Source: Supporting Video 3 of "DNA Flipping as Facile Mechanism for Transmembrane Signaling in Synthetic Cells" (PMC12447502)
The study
The authors make giant unilamellar vesicles (GUVs), cell-free lipid bilayer spheres used as synthetic cells. They enclose dye-labelled single-stranded DNA (the reporter) and add cholesterol-modified single-stranded DNA (Chol-ssDNA) outside, which anchors to the outer membrane leaflet. They study how the anchored DNA and the membrane behave.

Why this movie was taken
To look at the shape of GUVs that touch each other. Confocal time-lapse; one fluorescence channel, shown in cyan, most likely the enclosed reporter, which is complementary to Chol-ssDNA in the standard experiment. Its position shows whether reporter is in the vesicle interior or at the membrane. The lipid (DOPC in the standard experiment), dye (usually Atto565) and DNA concentrations are not stated for this movie. The image is on the right; the left side is a fixed text slide. The printed clock runs from 00m00s to 08m52s. Scale bar 5 µm.

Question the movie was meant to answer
How do reporter distribution, vesicle outline and the contact between touching GUVs behave over time?

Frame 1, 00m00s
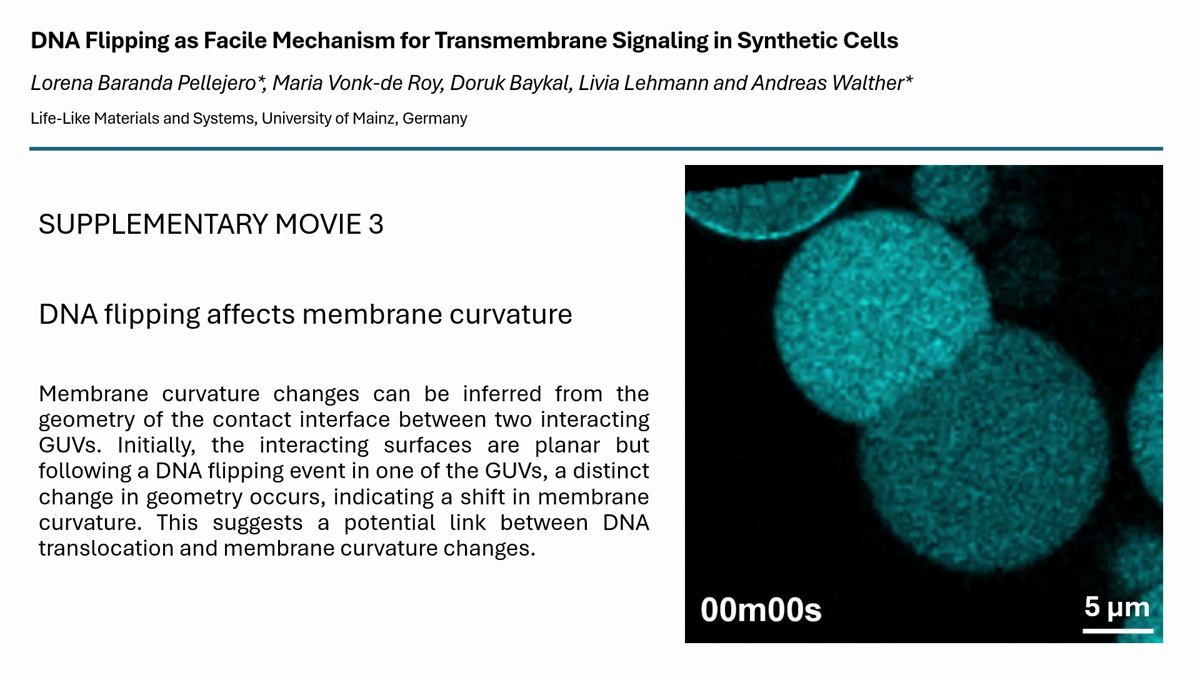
Each vesicle is a synthetic cell reduced to a lipid bilayer around a solution of dye-labelled reporter DNA. Chol-ssDNA anchors in the outer leaflet by its cholesterol, while its charged strand should stay outside because the oily membrane core resists it. The enclosed reporter therefore has no partner to bind unless Chol-ssDNA flips to the inner leaflet, or DNA passes through a transient defect. Hybridisation would then move reporter from the lumen to the membrane. The experiment asks whether this relocation accompanies a change in membrane shape, using the contact between two vesicles as a gauge of their balance of tension, pressure and adhesion.

At the start, the two touching GUVs, roughly 15 and 17 µm across, hold reporter evenly through their lumens with no bright rim, so little has bound the membrane. The smaller one is brighter, probably because it encapsulated more DNA. The sharp step in signal between them shows that their contents have not mixed, so they adhere or press together without having fused. Their free outlines are round, as expected for tense membranes, and their contact is nearly flat, suggesting similar internal pressures. A neighbour beside the smaller GUV already has a reporter-rich rim around a still-filled lumen, consistent with earlier flipping there, so vesicles probably switch at different times.

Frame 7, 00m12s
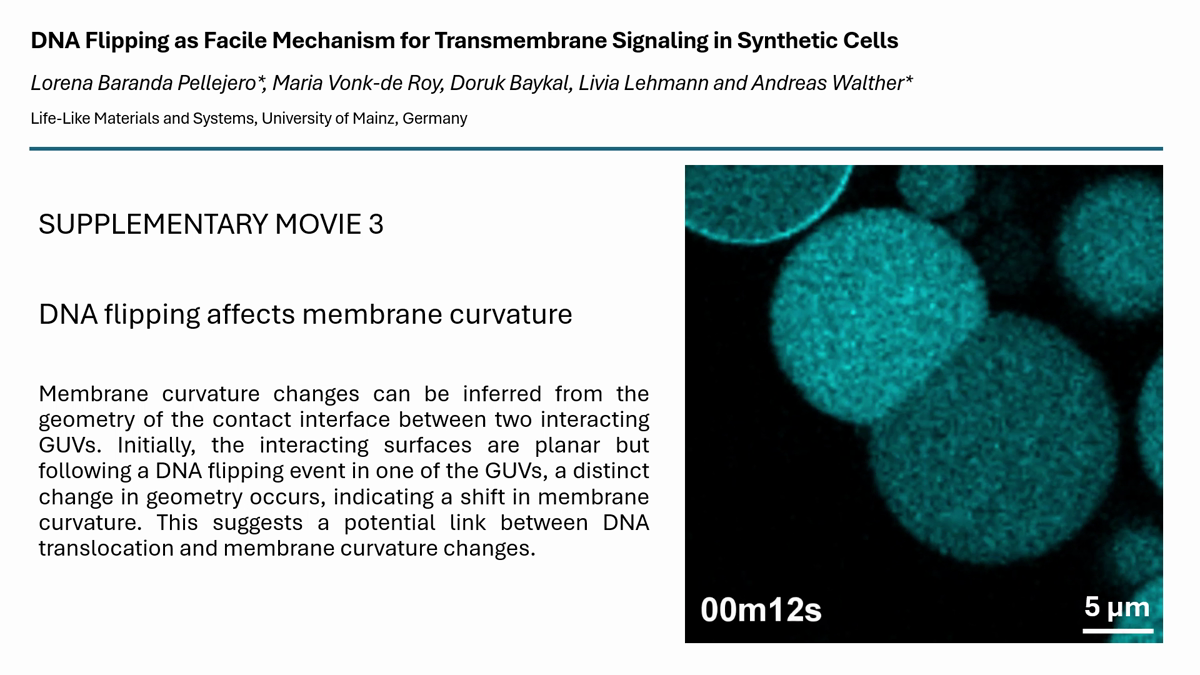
The pair is still in its starting state: reporter remains free in both lumens, with no rim on either membrane, so there is no sign yet that Chol-ssDNA has reached the inner leaflets in amounts that capture it. The contact stays nearly flat while the larger GUV pivots around the smaller one by about 5°, its centre moving roughly 0.9 µm. They stay in contact while turning, which suggests that they are held by adhesion that leaves the fluid membranes free to slide, and that their pressures remain close to balanced.

The smaller GUV also stays brighter, with a sharp step at the contact. Short DNA should diffuse across a vesicle this size within seconds, so a wide opening between them would already have blurred that step; a very small or brief pore could still go unnoticed.

The rimmed neighbour keeps its reporter at the membrane, as expected for stable binding. Another GUV, filled but rimless, enters the optical section beside the pair from about 5 s, growing wider and sharper-edged, most likely because it is drifting through the focal plane rather than swelling.

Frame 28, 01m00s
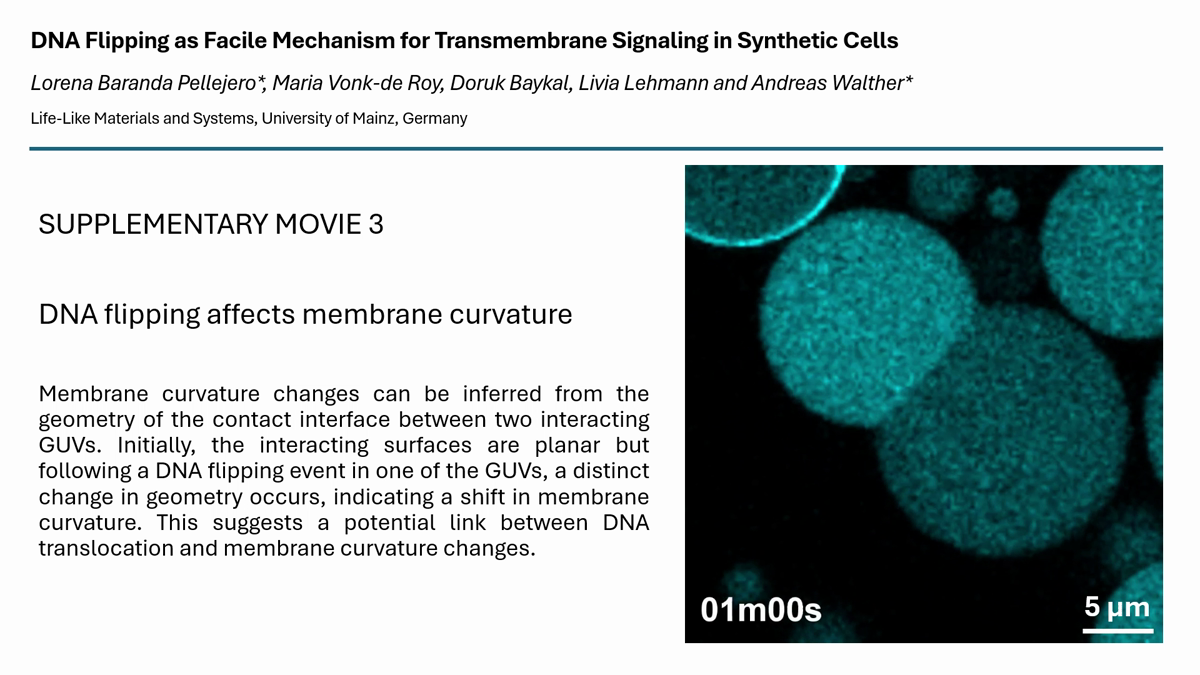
The rimmed neighbour is still moving reporter from lumen to membrane: its rim brightens over these 48 s while its interior dims. Photobleaching alone should not brighten a rim, and the touching pair shows no comparable dimming, so continued hybridisation to Chol-ssDNA on the inner leaflet is the likelier cause, although a small focus shift could sharpen the rim somewhat. Free DNA should cross a lumen this size within seconds, so this slower capture is probably limited by how fast Chol-ssDNA becomes available on the inner leaflet.

The pair, in contrast, has not switched. Both lumens remain evenly filled with no continuous rim, and their contact stays close to flat with the brightness step intact, so their membranes still separate the two solutions and their pressures remain nearly balanced. The GUV beside them now shows a broad, sharp, rimless section, as expected once it has drifted further into focus. Flipping thus appears to start separately in each vesicle, even among close neighbours.

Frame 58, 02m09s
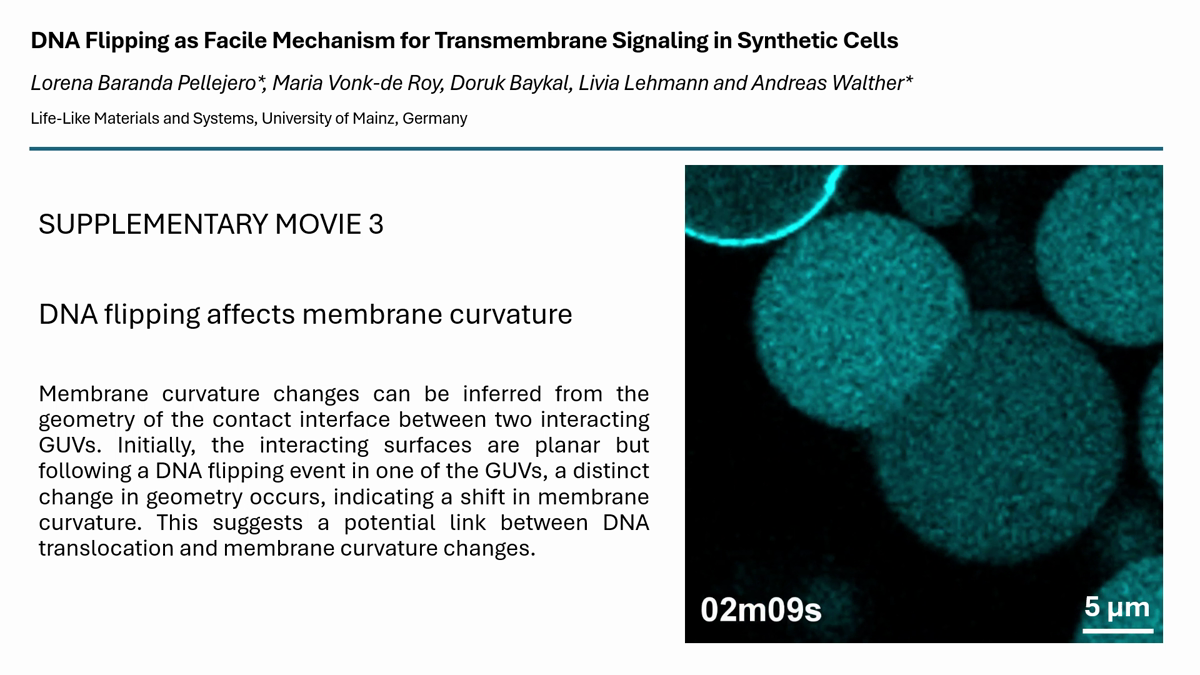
The rimmed neighbour goes on converting free reporter into membrane-bound reporter: over these 69 s its rim becomes brighter and more continuous while its lumen loses about a third of its signal, against about a tenth in the unswitched GUVs, which is probably bleaching. This gradual progress suggests that Chol-ssDNA keeps arriving on the inner leaflet, and the remaining lumen signal means some reporter is still unbound. Its membrane, smoothly round at first, develops a small inward kink by about 01m30s, beside a faint small body. Local pressing by that body is the simplest explanation; a softer membrane after reporter capture could help, but its tension is not measured.

The touching pair has still not switched. Both lumens remain evenly filled and rimless, with the brightness step intact and the contact nearly flat, while the two GUVs drift slightly together. The smaller GUV lies close to the rimmed neighbour and presumably sees the same external Chol-ssDNA, so neither proximity nor exposure alone sets the timing. A rare local event, such as a transient membrane defect, could explain the delay, but this movie cannot show one directly.

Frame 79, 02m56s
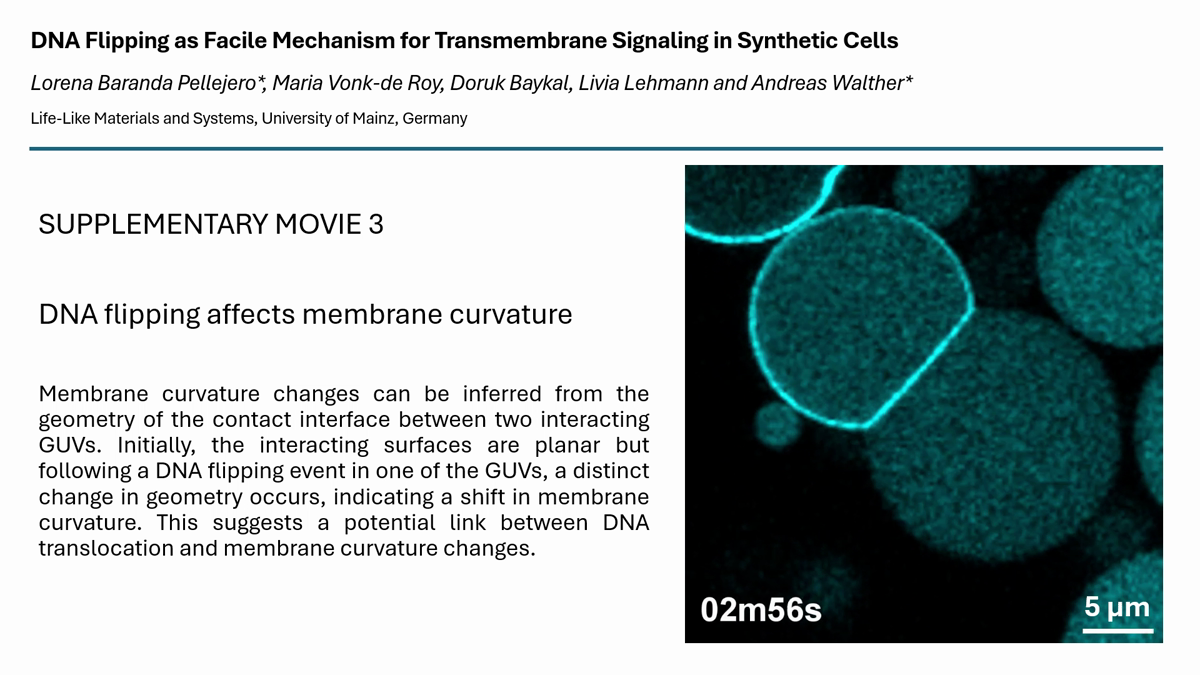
The smaller GUV has now switched, capturing its enclosed reporter at the membrane. A faint rim appears from about 02m20s to 02m26s and encircles the vesicle by about 02m47s as the lumen dims evenly. The contact stands out first to the eye, but there the rim lies between two filled lumens and shows easily; the free wall beyond one end of the contact gains bound reporter at much the same time, while the wall facing away from the larger GUV lags by roughly 10 s. Chol-ssDNA therefore seems to reach the inner leaflet on one side and spread, perhaps from a local defect whose exact site is unresolved. Sideways diffusion of anchored DNA could carry it around in tens of seconds, matching this spread. Leakage alone would empty the lumen without building a rim.

The larger GUV stays filled and rimless on its free outline, so the bright contact probably belongs to the smaller vesicle's membrane. The contact, now easy to trace, is almost straight, with a very slight bow toward the larger GUV, as similar tensions would predict because the smaller vesicle then has the higher pressure.

The earlier rimmed neighbour keeps its kink, although the faint body beside it is no longer clear.

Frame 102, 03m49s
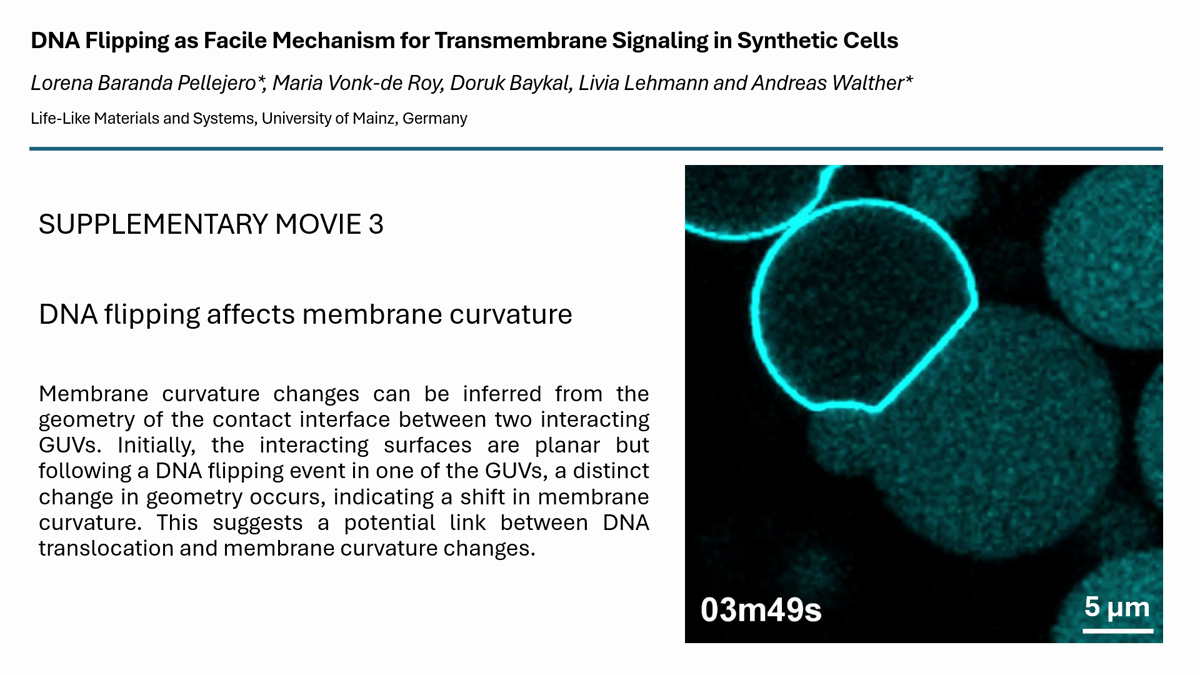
The smaller GUV has now moved most of its free reporter onto its membrane. Over these 53 s its lumen fades evenly from brighter than the larger GUV's to less than half as bright, while its rim strengthens all round. The even fading fits free DNA mixing faster than it is captured. The larger GUV keeps its rimless, filled lumen, so Chol-ssDNA capture still stops at the contact and the two solutions stay separate.

The main contact remains nearly straight, so switching has not visibly unbalanced the pressures there. The first clear deformation of this GUV is elsewhere: a small, dimmer body comes into the section in the cleft below the pair, and as it arrives, from about 03m08s, the switched membrane flattens against it, then bows inward to about 1 µm deep. A brighter small vesicle beside the same wall leaves the section by about 03m15s without denting it. The switched GUV may have become softer, through lower tension or lost volume. However, a small vesicle normally has a higher internal pressure at similar tension and would dent a larger one anyway, so the dent alone does not prove that flipping changed the membrane.

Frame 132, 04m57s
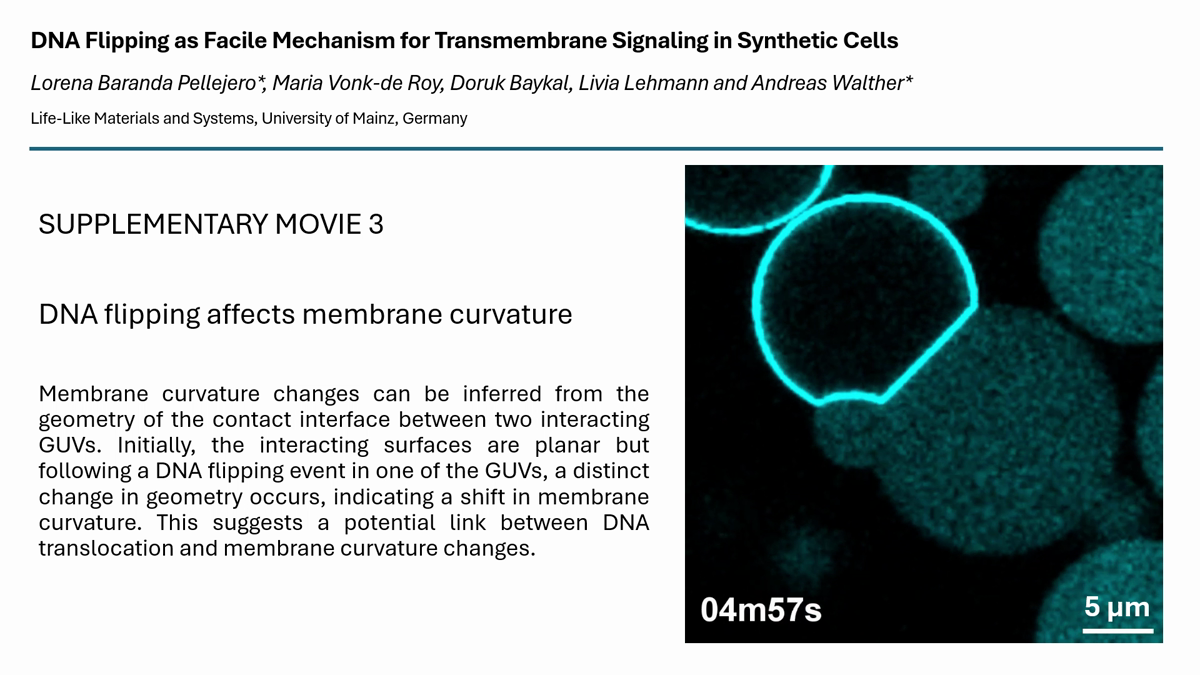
The smaller GUV has almost finished its switch: nearly all its reporter now sits on the membrane. Its lumen falls over these 68 s from about a sixth to about a twentieth of its starting signal, a slowing decline as expected when little free reporter remains to capture. The larger GUV still holds its reporter in solution with no rim, so more than two minutes of contact with a switched membrane has not triggered flipping in it.

The switched membrane gradually settles around the small vesicle, its uneven dent becoming a smoother, slightly deeper inward arch with a corner at each end, while the main contact stays straight. Pressures across the pair therefore still look balanced, and the bending remains local. The small body is about as bright as the larger GUV and no membrane is visible between them, so it could be a bud of that GUV rather than a separate vesicle.

The earlier rimmed neighbour's visible wall looks round again by the end. Its kink has either relaxed or passed beyond the edge of the field as that vesicle drifts outward, so it need not mean a lasting loss of tension.

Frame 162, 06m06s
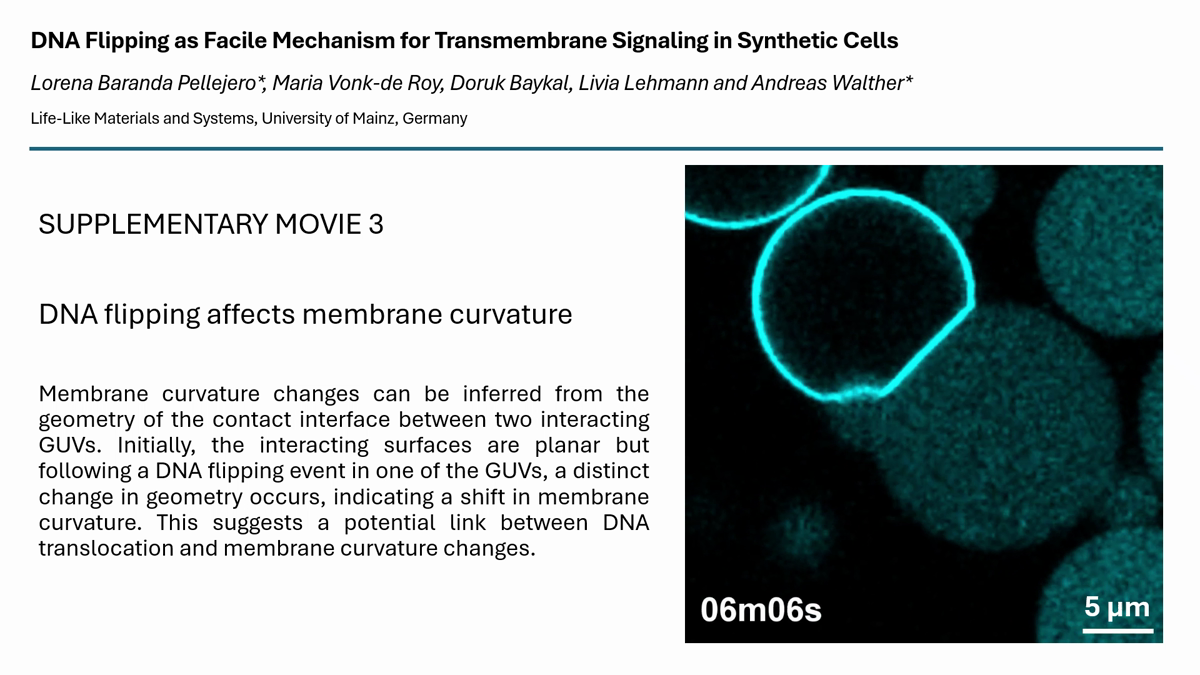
The smaller GUV has essentially completed its switch: its lumen stays dark and its rim stays strong over these 69 s, so reporter remains stably bound and little free strand is left to capture. The larger GUV still holds unbound reporter with no rim, now more than three minutes after its partner switched.

The main contact stays straight, so pressures across the pair still look nearly balanced. The change is at the dent: its smooth arch becomes uneven from about 05m31s, then shallower, and by 06m06s its membrane is blurred while the small body beneath it shrinks in section and fades. The body is probably drifting out of the focal plane, leaving a tilted stretch of membrane in the section, although a bud retracting into the larger GUV could look similar. Since dent and body fade together, the body's pressing is a likelier cause of the dent than curvature generated by bound DNA alone, but a softer switched membrane could still have made denting easier.

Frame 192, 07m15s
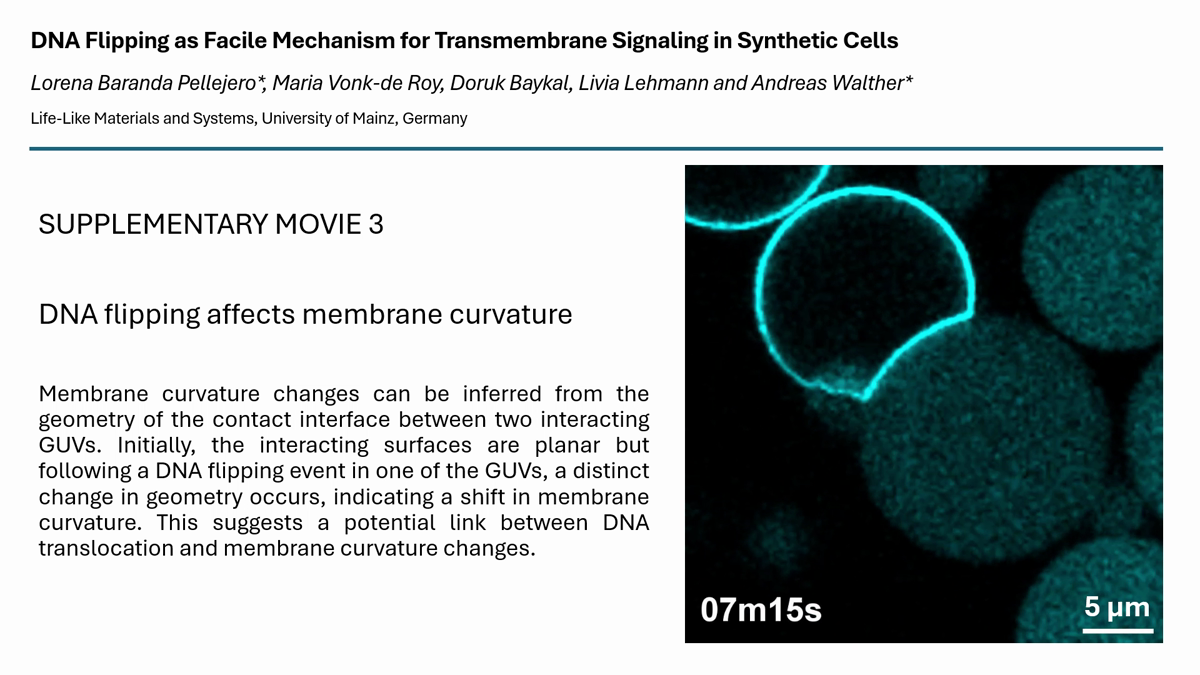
The pair has now lost its pressure balance: the unswitched larger GUV bulges into the switched smaller one. The change is a snap. The contact is still almost straight at 06m22s and is a clear arc, about 17 µm in radius, by 06m25s; it then deepens slowly to about 10 µm in radius by 07m15s. A curved contact bows toward the side with lower pressure, and at similar tension the smaller vesicle should have the higher pressure. The reversal therefore suggests that the switched GUV has softened, through lower tension or lost volume. Its free wall near the old dent also flattens and turns uneven, as a slack or locally pressed membrane would.

The bend begins about four minutes after the rim first appeared, with reporter capture essentially finished, so binding did not bend the contact directly. Steady leakage alone would not predict a jump within about 3 s; a threshold event, such as a brief pore, a contact edge slipping free, or the small body letting go, fits better, with slower relaxation afterward. The snap would displace only about 1% of the smaller vesicle's volume, too little to tell loss from reshaping in one section. The larger GUV remains filled and rimless, so the solutions stay separate. The small body persists only as a blur.

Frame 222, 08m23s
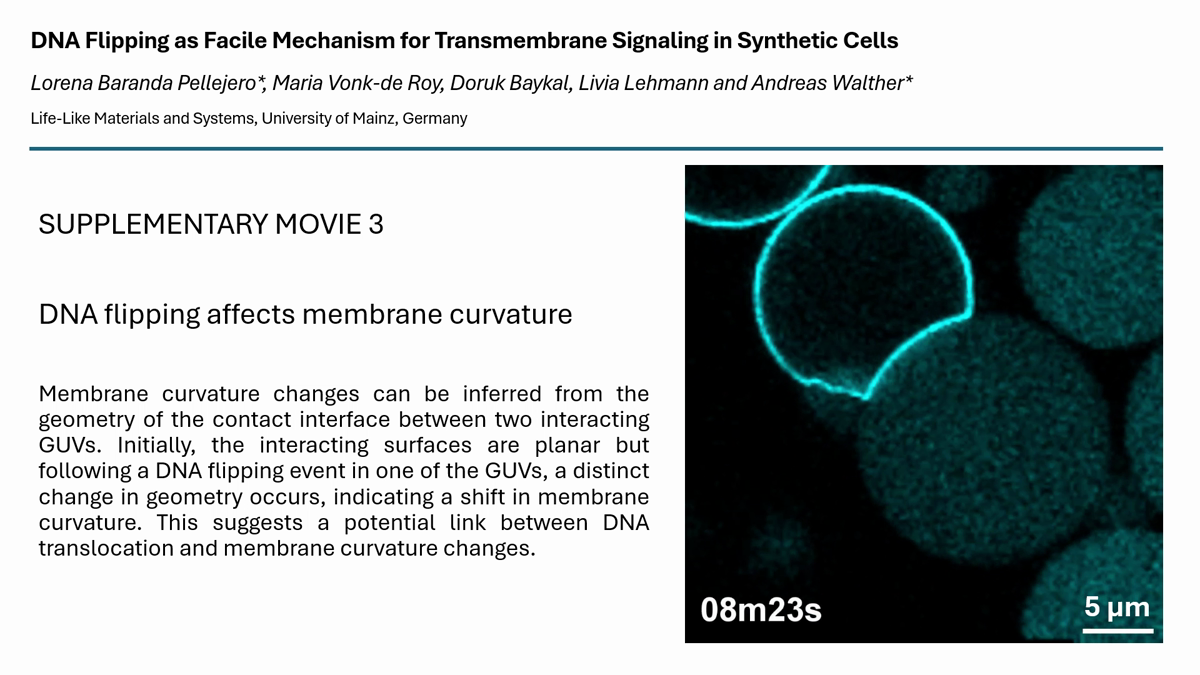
The pair settles into a new mechanical balance: over these 68 s the larger GUV keeps its bulge into the switched one, and the arc between them deepens only marginally and then holds. Its radius, about 9 µm, now nearly matches that of the larger GUV's free surface, so the larger vesicle is close to a complete sphere and the switched membrane drapes over it with little resistance, as expected if the switched GUV is the softer of the two. Rapid continuing leakage from it should have deepened the bulge further.

Most reporter stays bound at its membrane, but a faint, even signal returns to its lumen, roughly doubling while still far below the starting level; the unswitched lumens and the older rimmed neighbour show no such rise. A little reporter may be coming loose, or stray light from the membrane may contribute. The larger GUV remains filled and rimless about six minutes after its partner's rim first appeared, dimming slowly like the other unswitched GUV, probably by bleaching.

The wall near the old dent stays uneven and changes slightly in detail, with haze from the small body still around it. The rest of the free membrane stays smooth and round, so local pressing is at least as likely as general slackness. One pair in one optical section shows sequence, not cause.

